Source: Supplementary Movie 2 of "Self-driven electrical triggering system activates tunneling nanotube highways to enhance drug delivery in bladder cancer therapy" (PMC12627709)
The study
The authors make piezoelectric barium titanate nanoparticles carrying a drug (or a dye in its place) and folic acid, and test in cultured MB49 mouse bladder carcinoma cells and in animals how they are taken up and whether they pass between cells through tunneling nanotubes, thin cell-to-cell connections, with or without ultrasound.

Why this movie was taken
It belongs to the live-cell single particle tracking set, which compares free Cy5.5 dye, dye-labelled nanoparticles, and dye-labelled nanoparticles plus ultrasound. From the order in the text this is the free Cy5.5 control (no nanoparticles; apparently no ultrasound). Cells were given dye for 20 min, washed and imaged by confocal microscopy. Labels: Cy5.5 (the dye followed), Dil (cell membrane), Hoechst 33342 (nuclei). Colours are not stated for this movie; probably red, green and blue respectively. Single panel. The methods give 1 min intervals, 10 times; no clock is visible in the two frames supplied. The matching figure's scale bar is 10 µm.

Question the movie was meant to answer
Does the Cy5.5 signal change position over time within cells or along the connections between them, and if so, where and how far?

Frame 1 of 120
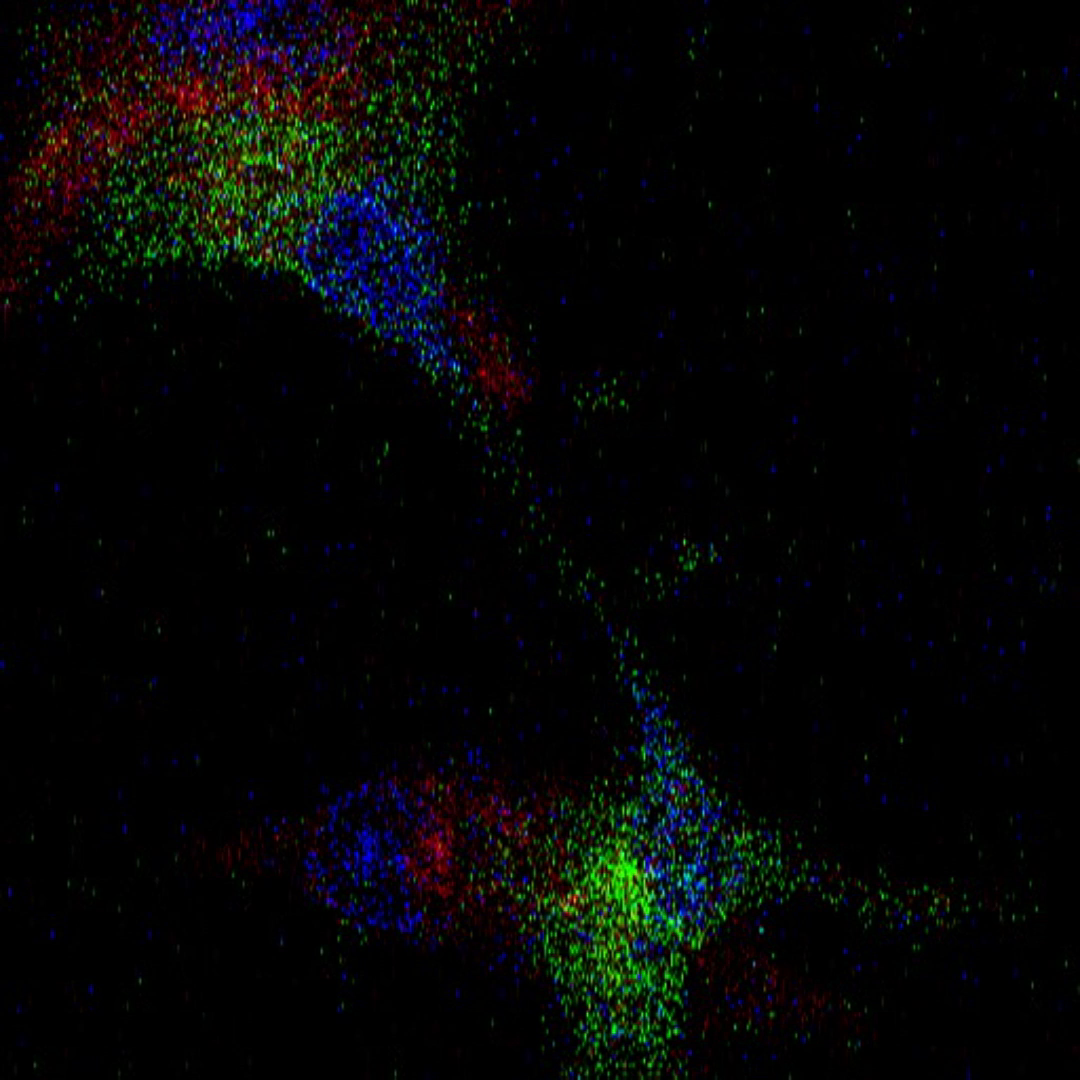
These MB49 bladder carcinoma cells provide a test of whether free Cy5.5, without a nanoparticle carrier, stays where it was taken up or moves within and between cells. Tumour cells in culture can build tunneling nanotubes, actin-supported membrane tubes that carry vesicles and organelles to neighbours. If such a route moves this dye, Cy5.5 should enter a connection and advance along it.

At the start, two small cell groups face each other across bare substrate. Assuming the usual colour assignment, Hoechst marks the nuclei, and a sparse DiI trail runs from a tapered lower cell, the one richest in DiI, toward the upper group. The assignment is not secure: in a companion nanoparticle movie the bodies that travel along a connection appear in the signal read here as DiI. The trail could be a nanotube, a thin protrusion, a retraction fibre or a bridge left from division; with no actin label and so few photons, even its continuity is uncertain. The tapered cell's nucleus points into its root.

Cy5.5 is already inside cells but uneven: it gathers beside the nucleus of one lower cell, spreads through part of the upper group, and forms a patch at the upper cell's end facing the trail. A small dye free in cytosol would even out within seconds, so these patches probably reflect endosomes, lysosomes or membrane binding. The DiI-rich neighbour also holds clustered Cy5.5, roughly half as much once overlap from its strong DiI is allowed for, and its sideways process carries a small Cy5.5 spot. The trail shows only weak Cy5.5 signal, partly overlap from DiI; one frame cannot show movement.

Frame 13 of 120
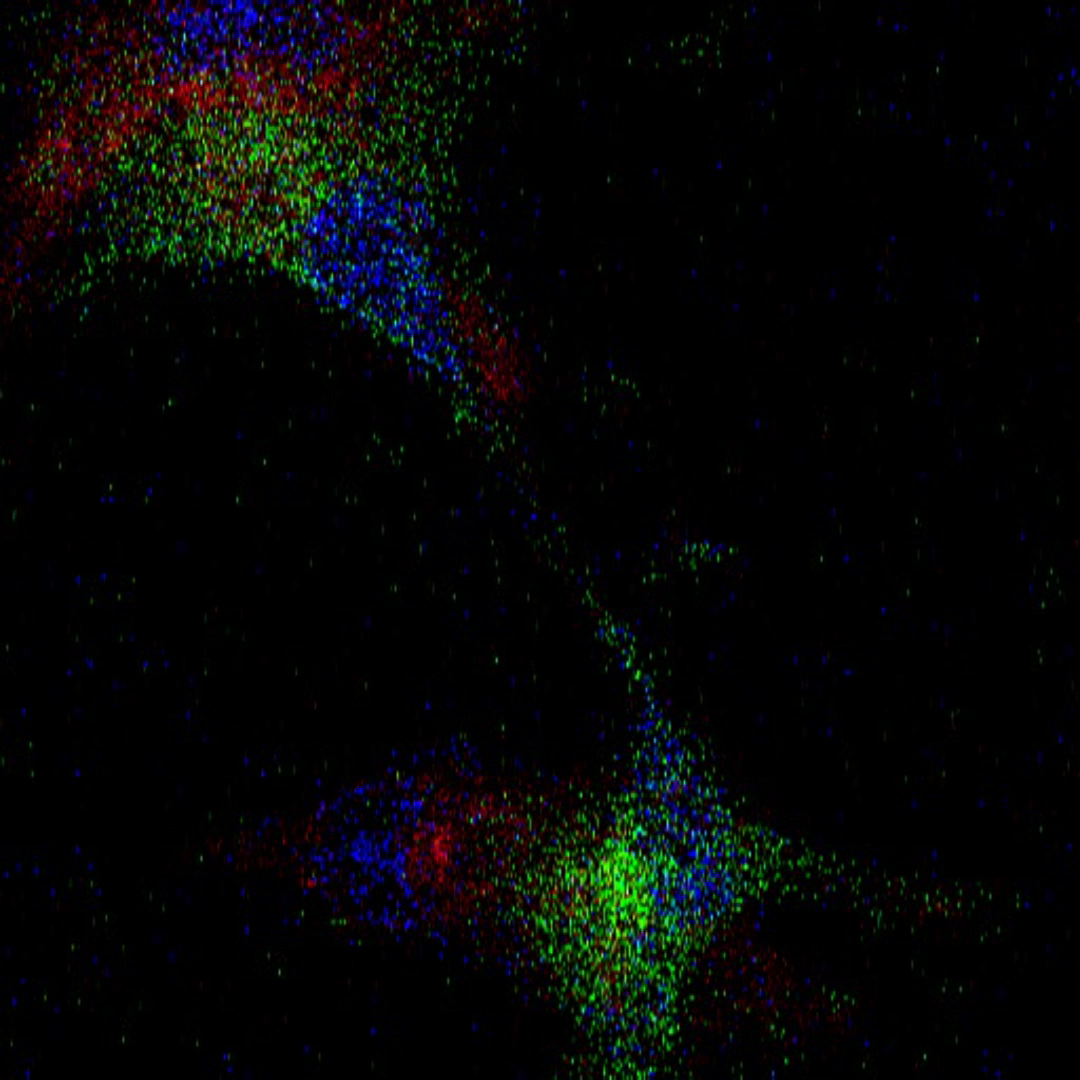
The Cy5.5 stays in the same compartments over this interval, with no resolvable transfer between the cell groups. It remains beside the nucleus of the lower cell, across the upper group and in the patch at the upper cell's tip, and none of these pools visibly extends toward the trail. Such retention fits dye held in endosomes, lysosomes or membranes. Vesicles could still shuttle within a pool without changing its outline, and a few carriers would be lost in this sparse signal.

The DiI trail persists along the same path, which strengthens the case for a real membrane structure rather than chance photons, although its middle stays too faint to prove continuity. DiI looks denser just beyond the lower cell's taper now, perhaps a local membrane thickening, but one sparse image cannot separate that from photon noise. A weak Cy5.5 signal accompanies the DiI there and rises in step with it, as spectral overlap would; it forms no distinct body and does not advance, so it is not evidence of dye transport.

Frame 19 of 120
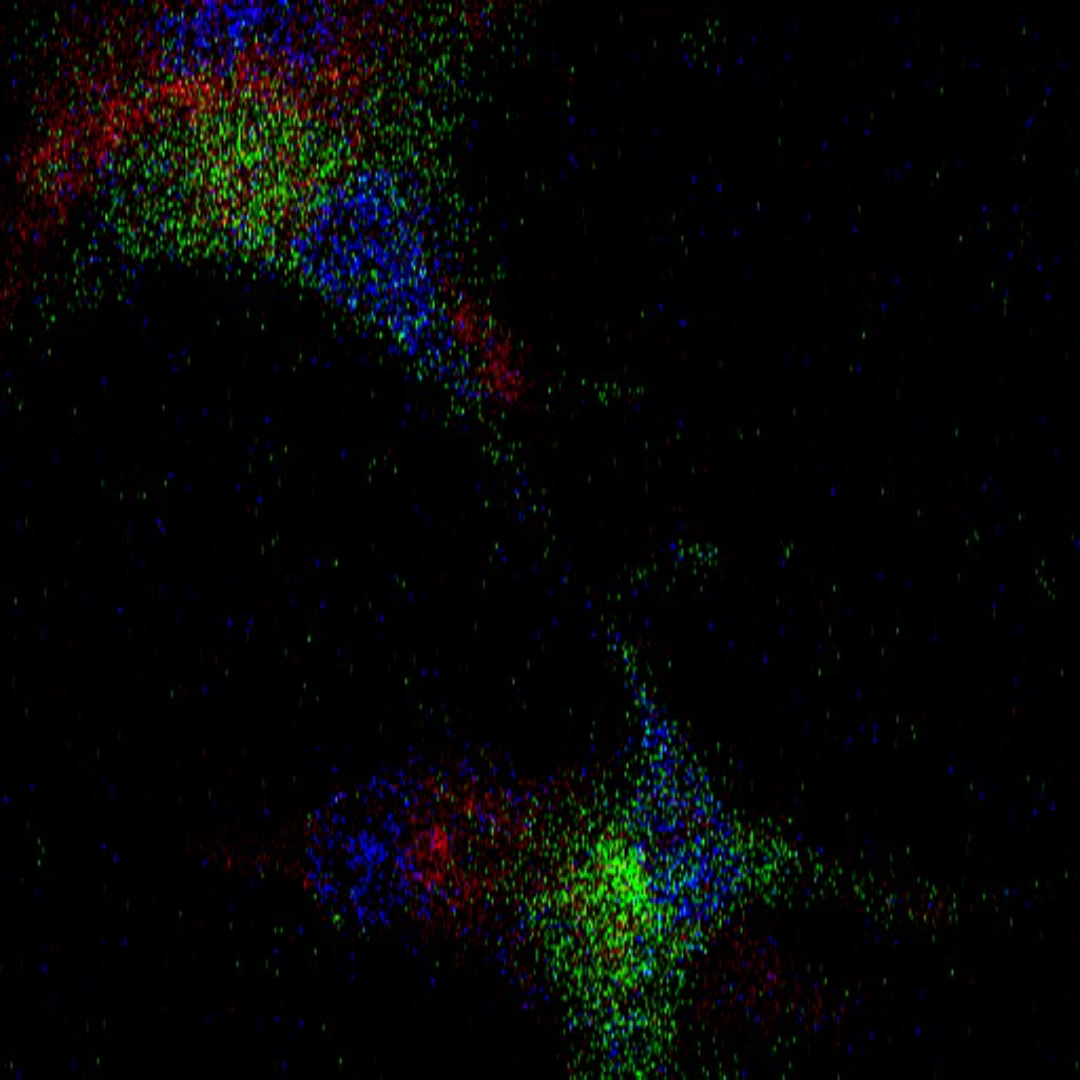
The cells still hold Cy5.5 in separate pools, and none has moved into the gap between the two groups. The perinuclear spot in the lower cell keeps its place beside the nucleus. The patch at the upper cell's tip looks slightly more compact but does not advance beyond it, a difference that photon noise alone could give. This continues to favour dye held in endosomes, lysosomes or membranes.

The possible connection has become harder to see: DiI beyond the lower cell's taper is sparser, and the middle of the trail nearly disappears. The thickening suggested earlier has not lasted, so it was probably noise. The trail carries so few photons that a drop of this size can arise by counting chance, and the nuclei keep their sharpness, so neither a swing out of the focal plane nor retraction is needed to explain it. A DiI fragment beside the trail remains, which argues against a general loss of signal. No distinct Cy5.5 body appears on this route.

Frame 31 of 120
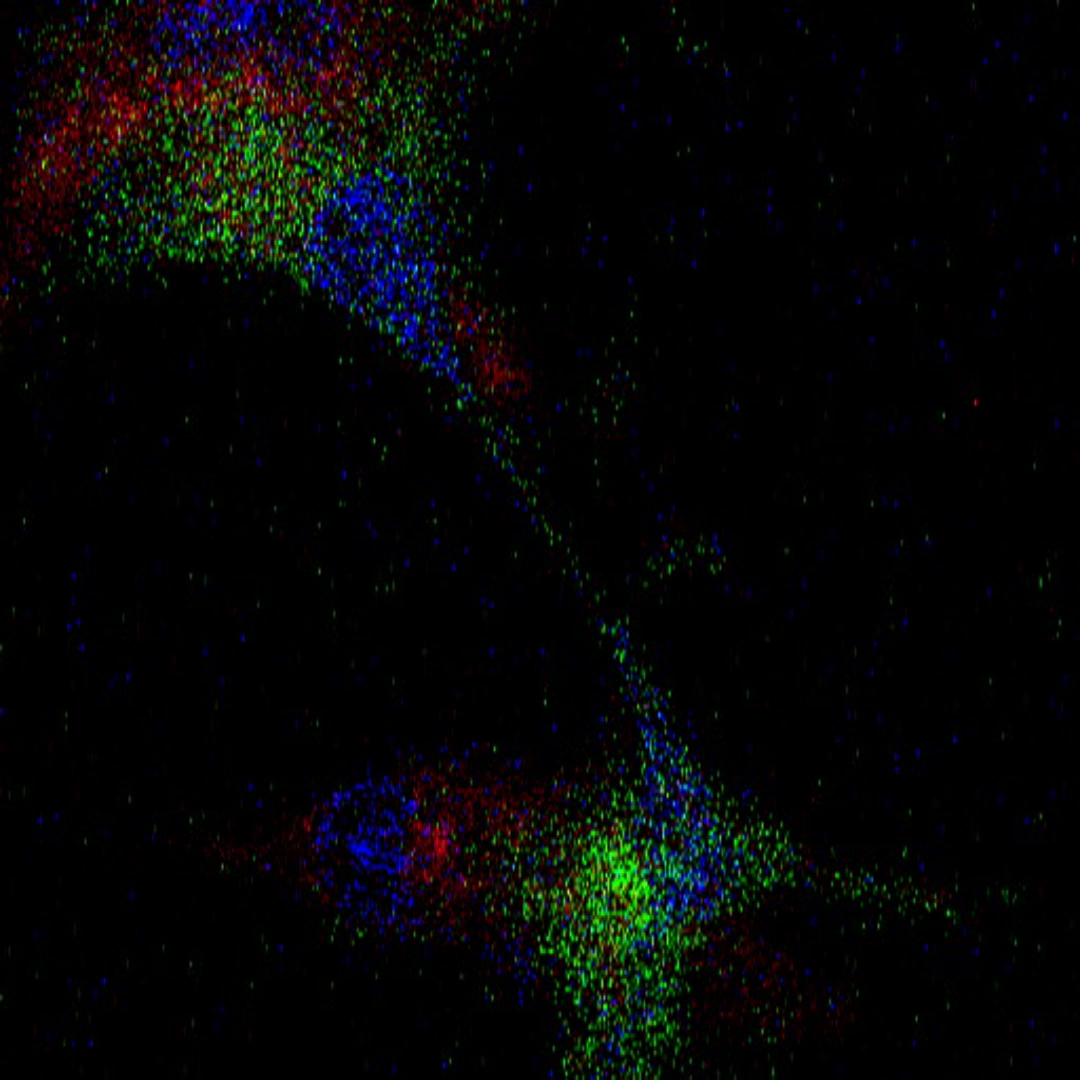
The two cell groups still appear linked by a thin membrane process, and it now shows more completely than before: DiI traces a narrow, nearly straight line from the lower cell's taper to the pointed end of the upper cell. The line follows the path seen from the start, so the process has probably been there throughout, with its faint middle rising and falling with photon noise. Its straight course suggests a membrane strand under tension, as expected of a nanotube, but a taut retraction fibre or a bridge left from cell division would look similar, and DiI cannot show whether the interior is open at both ends.

Weak Cy5.5 signal lies along the strand as well, and it is fuller in this same image, upper part included. Because it strengthens together with DiI, overlap between the labels explains much of it; a thin film of dye in the strand's membrane or lumen is possible too. No compact Cy5.5 body sits on the strand, while the dye beside the lower cell's nucleus and in the patch next to the strand's upper end stays in place. This fits dye trapped in organelles or membranes, though rare, dim carriers could still escape detection.

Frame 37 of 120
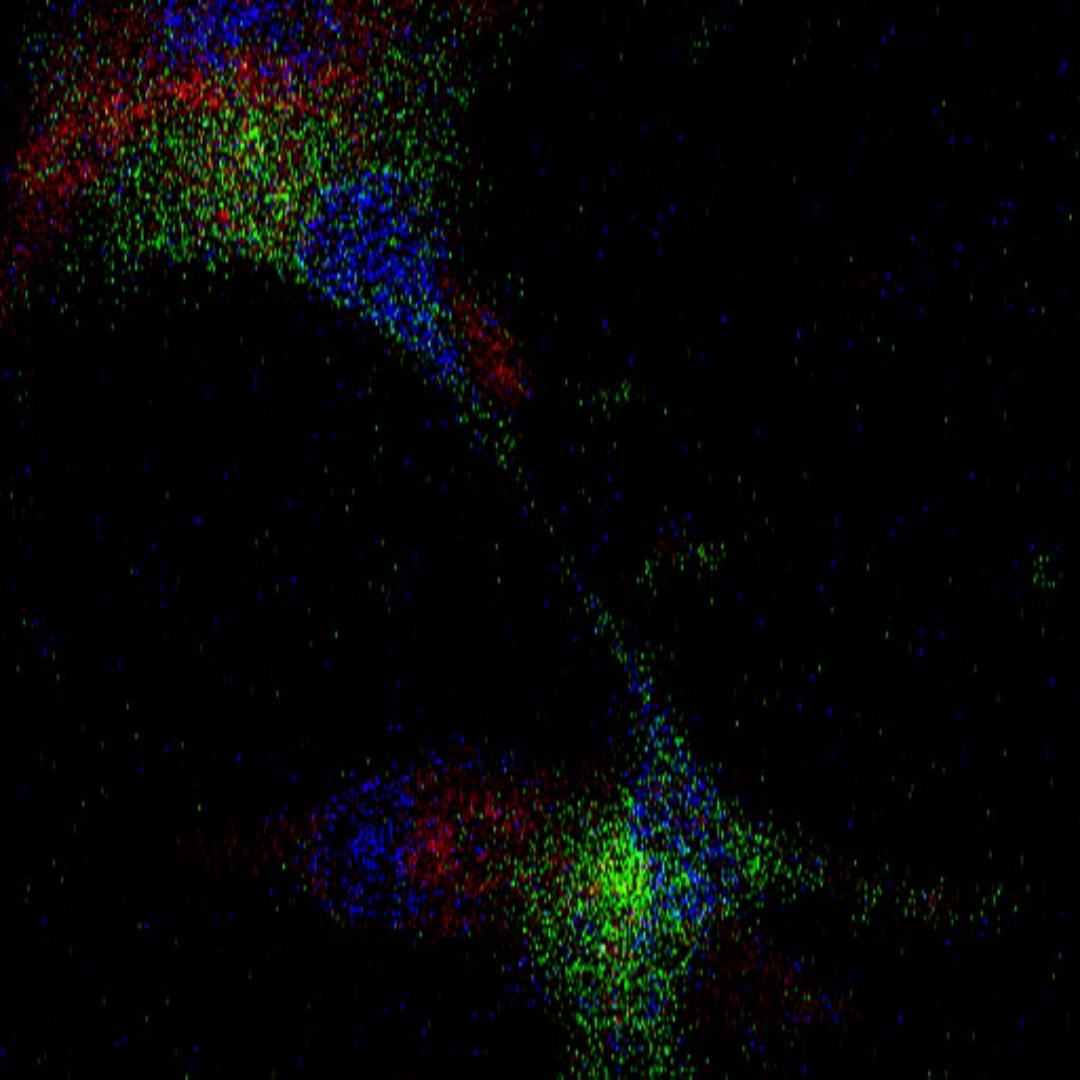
The lower cell keeps its Cy5.5 beside the nucleus and none visibly leaves along the connection. Its compact perinuclear spot looks looser, and slightly more dye shows on the side facing its DiI-rich neighbour. Dye-bearing endosomes or lysosomes moving outward along microtubules could do this, but both changes are about as large as the photon noise, so outward movement is not shown. The nucleus beside it is about as sharp as before, which gives no sign of a focus shift.

The membrane strand still follows the same route, densest where it leaves the lower cell, while its middle thins. That agrees with a faint process sampled by few photons rather than with breakage. The upper cell's tip patch stays in place. A few isolated Cy5.5 points over the off-path DiI fragment are too sparse to count as transport.

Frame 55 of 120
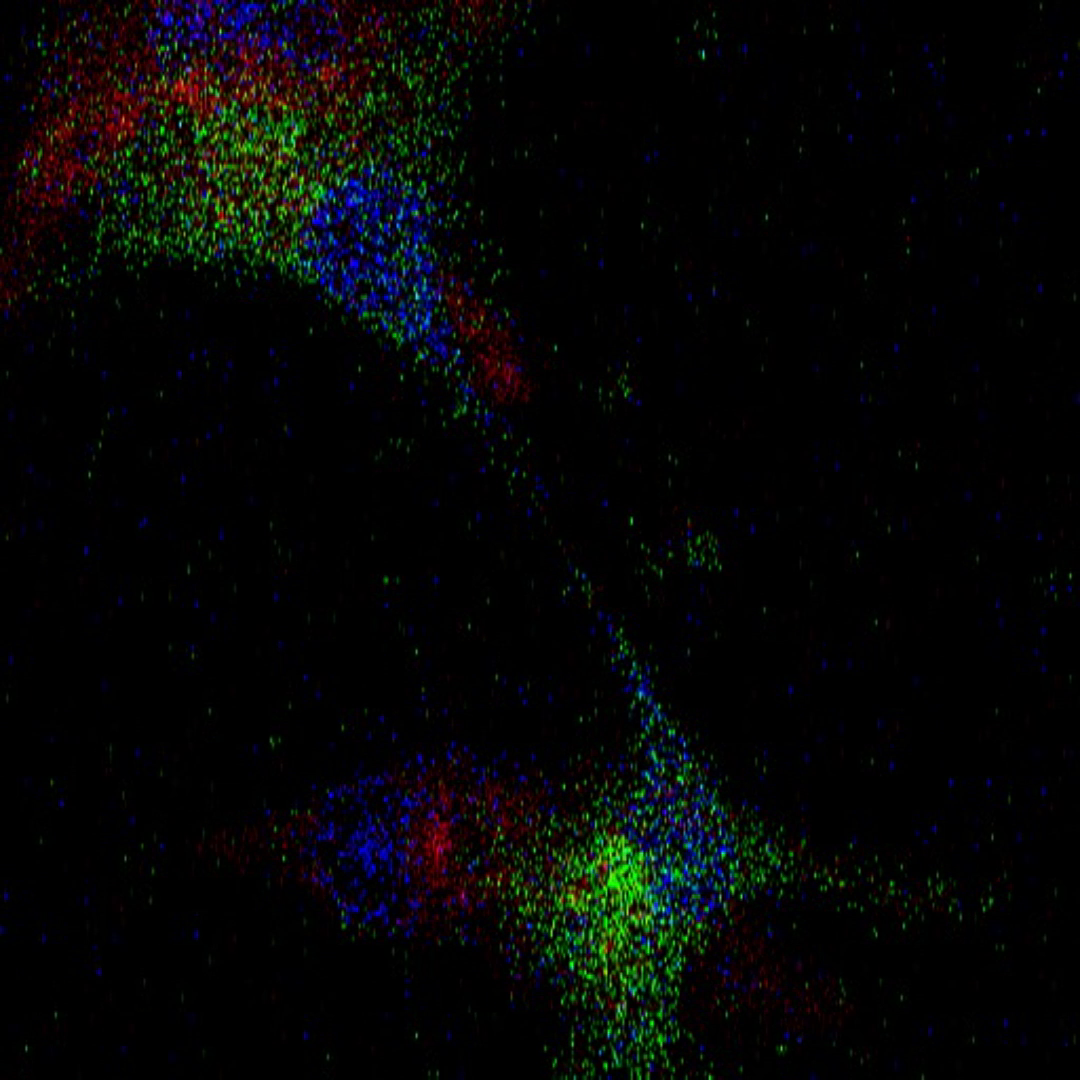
The lower cell keeps its Cy5.5 beside the nucleus, and nothing visibly leaves along the connection. The dye tightens into a compact spot, loosens, then tightens again, while the slight excess toward the neighbour fades. Swings of this size are expected from photon noise, so they need no vesicles moving out along microtubules. The stable pool still fits dye held in perinuclear endosomes or lysosomes, as does the unmoved patch at the upper cell's tip.

The membrane strand persists on its path, more complete for a moment before its middle thins again, so it shows no sign of retracting. Presumed Hoechst signal fills the lower cell's taper and the strand's base, as it has from the start. It runs on from that cell's nucleus, nearly as dense as the nucleus itself and well above the cytoplasm, so the nucleus is probably drawn out into a tail that points into the strand. Its position is steady, so it is not cargo entering.

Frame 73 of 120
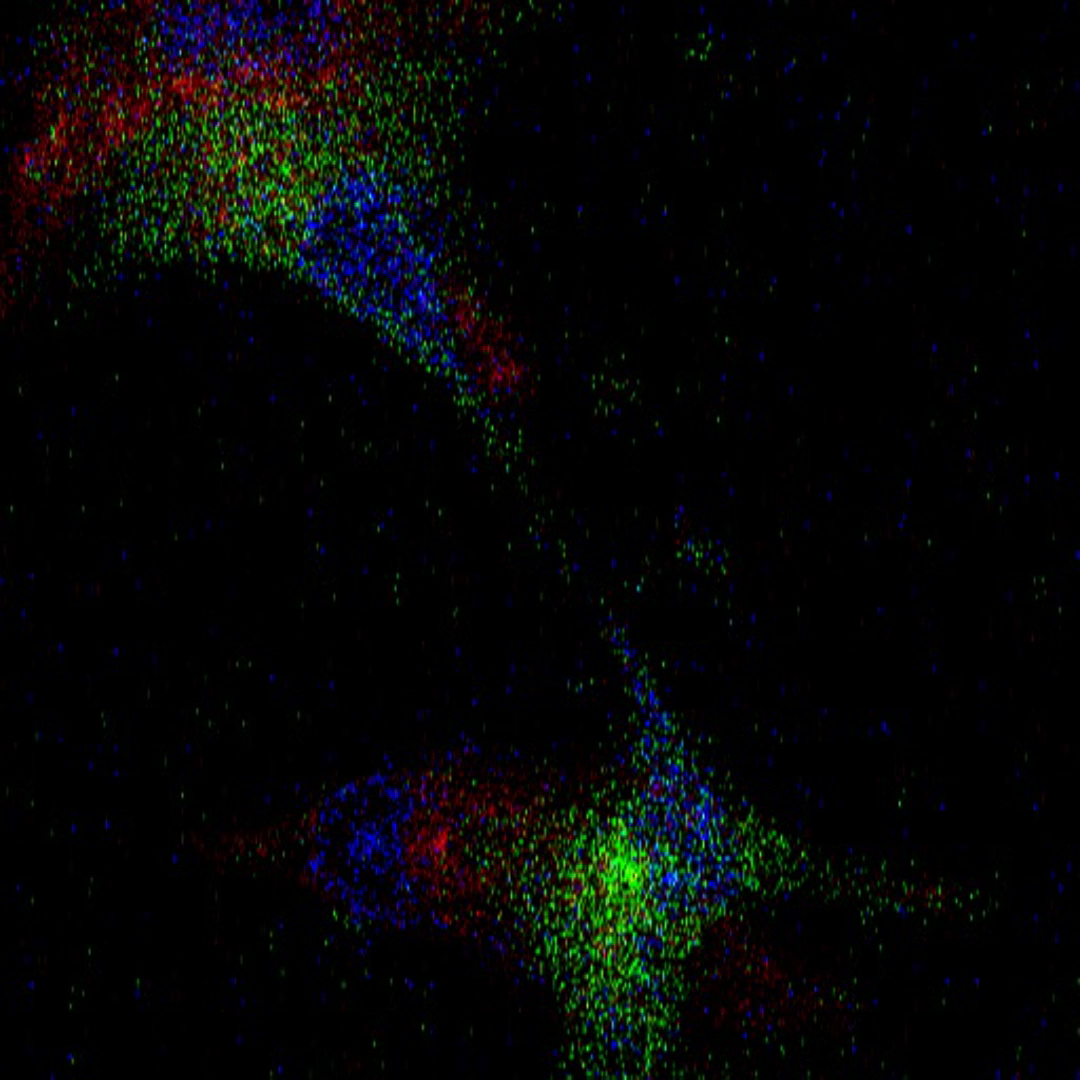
The cells keep Cy5.5 where it was, and none visibly travels between them. In the lower cell it still gathers beside the nucleus, with weaker signal toward the DiI-rich neighbour, and the upper cell's tip patch keeps its position. These pools have now outlasted repeated chances for freely diffusing dye to even out, which supports storage in vesicles or binding to membranes, though no organelle marker identifies which.

The membrane strand's two ends remain aligned. DiI is denser where it leaves the upper cell, while the stretch above the lower root thins; this is within the earlier flicker, so neither growth nor breakage is shown. The upper root runs along one side of the Cy5.5 patch, suggesting that the patch lies beside the junction rather than filling its mouth.

The DiI-rich lower cell's sideways process holds a small Cy5.5 spot partway along, clear now after looking faint around frame 55. It sits where it did in the first image, so it is probably one dye-bearing vesicle or cluster held in place rather than moving cargo.

